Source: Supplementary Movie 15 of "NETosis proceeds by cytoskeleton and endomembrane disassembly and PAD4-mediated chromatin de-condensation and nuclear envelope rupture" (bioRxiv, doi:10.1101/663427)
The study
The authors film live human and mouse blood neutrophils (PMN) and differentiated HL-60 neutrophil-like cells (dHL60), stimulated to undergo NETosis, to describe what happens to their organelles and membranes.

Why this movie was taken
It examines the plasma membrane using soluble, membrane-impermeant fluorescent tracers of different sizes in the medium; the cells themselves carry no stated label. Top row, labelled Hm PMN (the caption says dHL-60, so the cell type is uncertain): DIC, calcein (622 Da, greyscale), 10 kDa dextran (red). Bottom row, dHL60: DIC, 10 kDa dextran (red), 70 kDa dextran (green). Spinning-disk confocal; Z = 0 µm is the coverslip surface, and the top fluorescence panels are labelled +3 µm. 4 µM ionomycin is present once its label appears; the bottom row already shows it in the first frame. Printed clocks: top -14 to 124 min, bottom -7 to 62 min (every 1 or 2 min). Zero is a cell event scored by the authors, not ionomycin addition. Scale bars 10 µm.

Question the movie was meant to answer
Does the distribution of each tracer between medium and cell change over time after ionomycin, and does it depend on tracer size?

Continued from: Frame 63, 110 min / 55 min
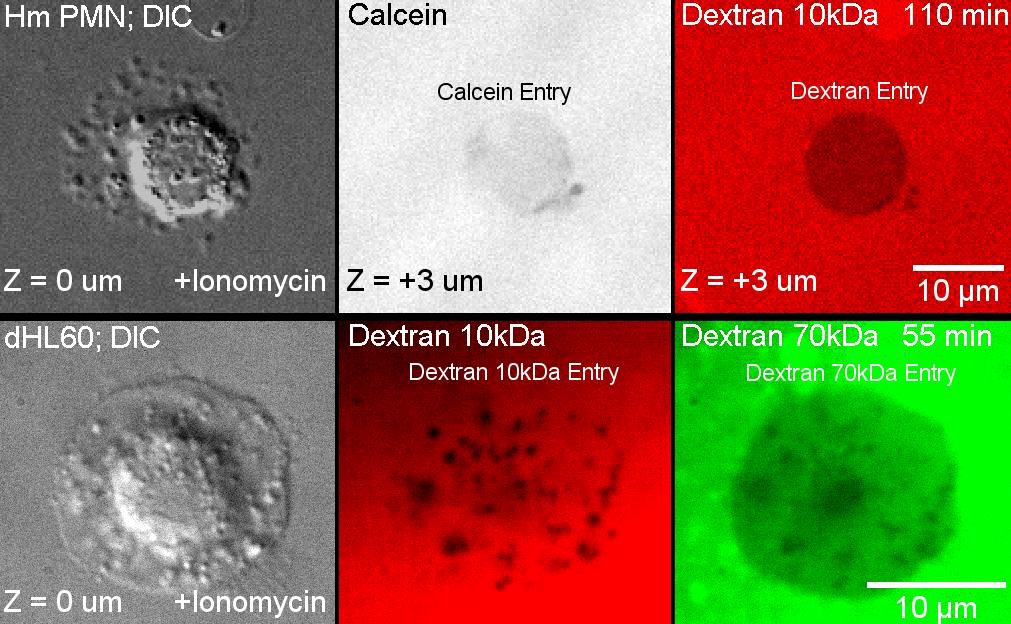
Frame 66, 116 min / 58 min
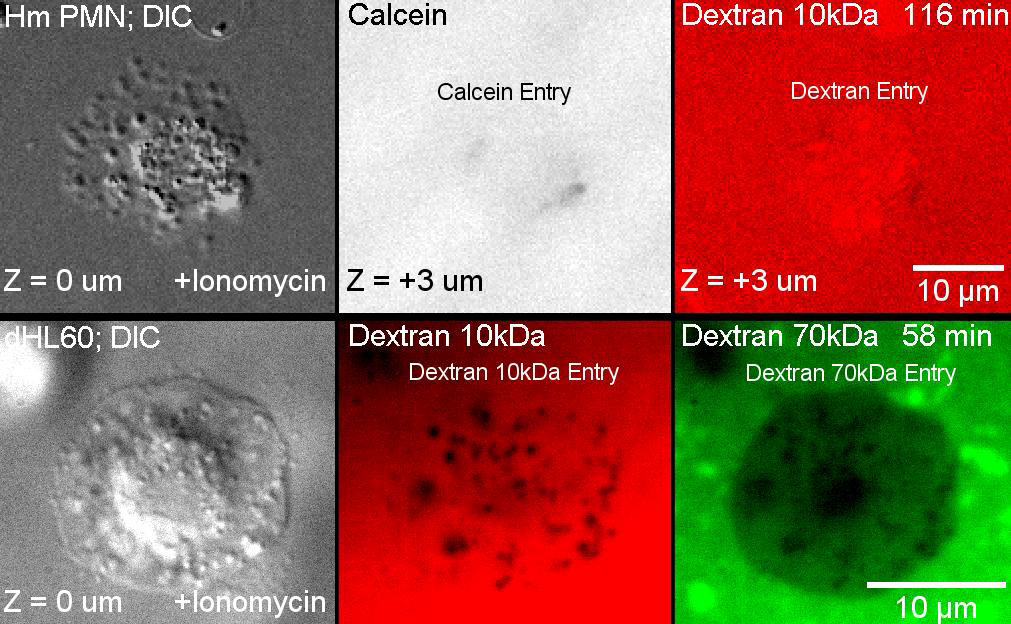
The upper cell's plasma membrane now fails as a barrier, and its contents appear to spill past its former edge. Its 10 kDa dextran rises only modestly through 114 min, then within 2 min slightly exceeds the medium, while calcein's remaining contrast almost vanishes. At the same step the round +3 µm profile gives way to an irregular dextran-rich patch reaching up to about 3 µm beyond the former outline, and the body's DIC shading drops by about 40%, leaving a granular disc and edge remnants. The cell has probably ruptured, losing its remaining cytosol, with the gradual leak as a prelude. Swelling chromatin can burst the plasma membrane in PMA-stimulated neutrophils (PMC6138659), and chromatin that binds the tracer would explain the patch, but other debris could too, and DNA release cannot be confirmed without a DNA label. A strip and spot beside it still exclude calcein, so some membrane remnants probably stay sealed.

The dHL60 cell keeps its outline and its partial 70 kDa filling. Its interior and the medium dim together from 56 min, supporting the 55 min brightening as background, and its dark compartments persist. A rounded body arriving nearby, probably another cell, excludes both dextrans.

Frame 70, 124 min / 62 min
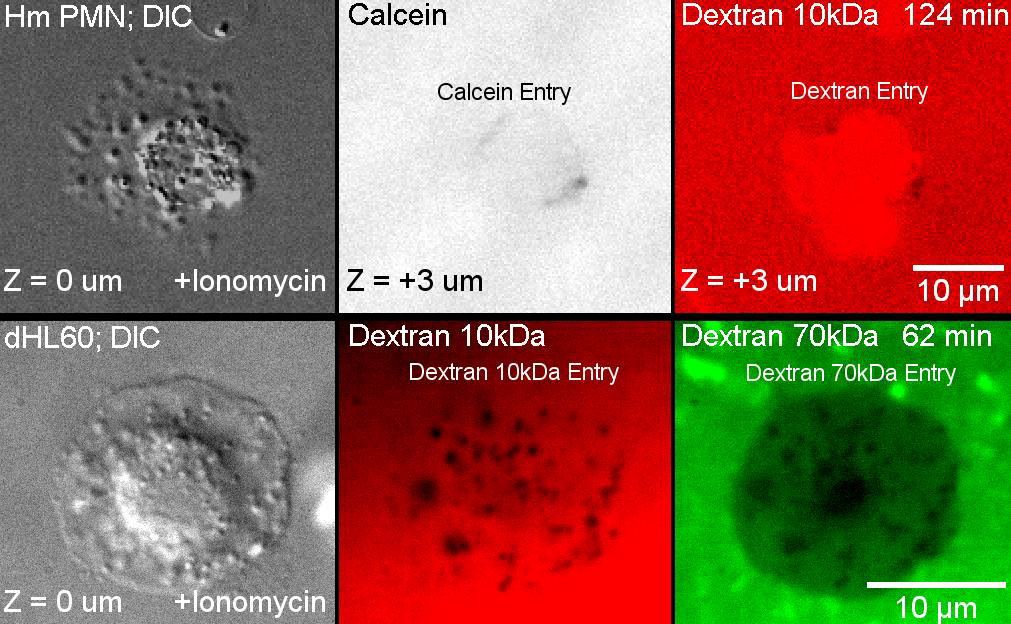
The upper cell's remains concentrate 10 kDa dextran above the medium, which passive entry alone cannot do, so something released or exposed there is probably binding the tracer. The signal brightens steadily and its patch grows from about 13 µm to nearly 16 µm across at +3 µm between 118 and 124 min, with lobes reaching about 5 µm beyond the outline the cell had before it failed. Material therefore seems to be expanding out of the cell, as an emerging neutrophil extracellular trap would. In a companion dHL60 film, labelled DNA first fills the permeabilised cell and then spreads past its edge in a similar way. Decondensed chromatin is thus a good candidate, but proteins or membranes could bind the tracer too; without a DNA label, NET release remains unproven. Calcein shows no matching excess, though its medium is near display white. The granular disc and surrounding dots stay in place at the glass, so the remnant remains attached.

The dHL60 cell keeps 70 kDa dextran well below the medium 15 min after entry, with 10 kDa near equilibrium. Resealed or narrow openings, or crowded cytoplasm, could maintain this. Dark compartments and the DIC margin persist. Across these two cells, entry follows size: calcein before 10 kDa, and 10 kDa before or more fully than 70 kDa.

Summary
An intact neutrophil plasma membrane excludes hydrophilic tracers. Ionomycin carries Ca2+ into the cell, and here early surface remodelling was followed, after a long delay, by stepwise loss of that barrier. Within minutes of treatment, the upper cell's fringe at the glass became beaded and then scattered dots, probably shed microvesicles, as the cell rounded (0-18 min). The dHL60 cell smoothed its margin while staying spread. Both then kept their tracers out for a long period. The upper cell began to widen at about 66 min, admitted calcein from about 70 min, and took up 10 kDa dextran slowly until the rise steepened after about 102 min. At 116 min its DIC shading dropped abruptly and dextran exceeded the medium in an irregular patch, which spread up to about 5 µm past the former cell edge by 124 min. The dHL60 cell leaked 10 kDa dextran from about 34 min. At 46 min this leak abruptly accelerated, peripheral DIC shading fell and 70 kDa dextran began to enter, climbing by about 49 min to a level well below the medium that lasted to 62 min. Its DIC margin persisted. Widening or multiplying openings, then rupture in the upper cell, fit best, but DNA release was not shown.

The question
Yes: each tracer's distribution changes after ionomycin, and entry depends on size. In the upper cell, calcein is inside at 72 min and rising at 98 min while 10 kDa dextran is still largely excluded; by 116-124 min both have entered. In the dHL60 cell, 10 kDa dextran leaks detectably for about 12 min without 70 kDa. From 46 min both enter, but 10 kDa nearly equilibrates within 1-2 min while 70 kDa reaches only about 40% of the medium's displayed brightness. The movie answers clearly for these two cells, only partly in general. There is one cell per tracer pair, no untreated time course, no cell with all three tracers, and uncertain identity in the upper row. Different brightness, display cut-offs and detection limits could also shift apparent entry times. A smooth round neighbour, perhaps an erythrocyte, became indistinguishable from the medium in both tracers within 2 min (90-92 min), so loss of exclusion is not always graded.

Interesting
1. The upper cell's 10 kDa dextran exceeds the medium and spreads beyond the former cell outline (116-124 min). Expanding chromatin may be binding it and emerging. The excess and spread are clear, their cause uncertain. Test: add a DNA dye, DNase and dextrans of different charge or fluorophore.

2. The dHL60 cell shows no void in 70 kDa dextran as large as the round centre seen in DIC, only a dark patch about 3-5 µm across (49-62 min). Intact nuclear pores largely exclude this size, so the nuclear envelope may already be leaky, with the patch being dense chromatin or an organelle. Low confidence, because the nucleus may lie partly outside this plane. Test: z-stacks with lamin and DNA markers.

3. The dHL60 plasma membrane opens abruptly at 46 min, with a simultaneous fall in peripheral DIC shading that suggests cytosol escaping, yet 70 kDa dextran then plateaus while small compartments stay dark. This suggests transient or narrow openings with organelle membranes still sealed. Moderately confident in the timing and plateau, less in their cause; crowding could also lower the signal. Test: film a cytosolic fluorescent protein alongside the tracers, add a second-colour 70 kDa dextran late, bleach the interior and watch recovery, and block ESCRT repair or gasdermin D.

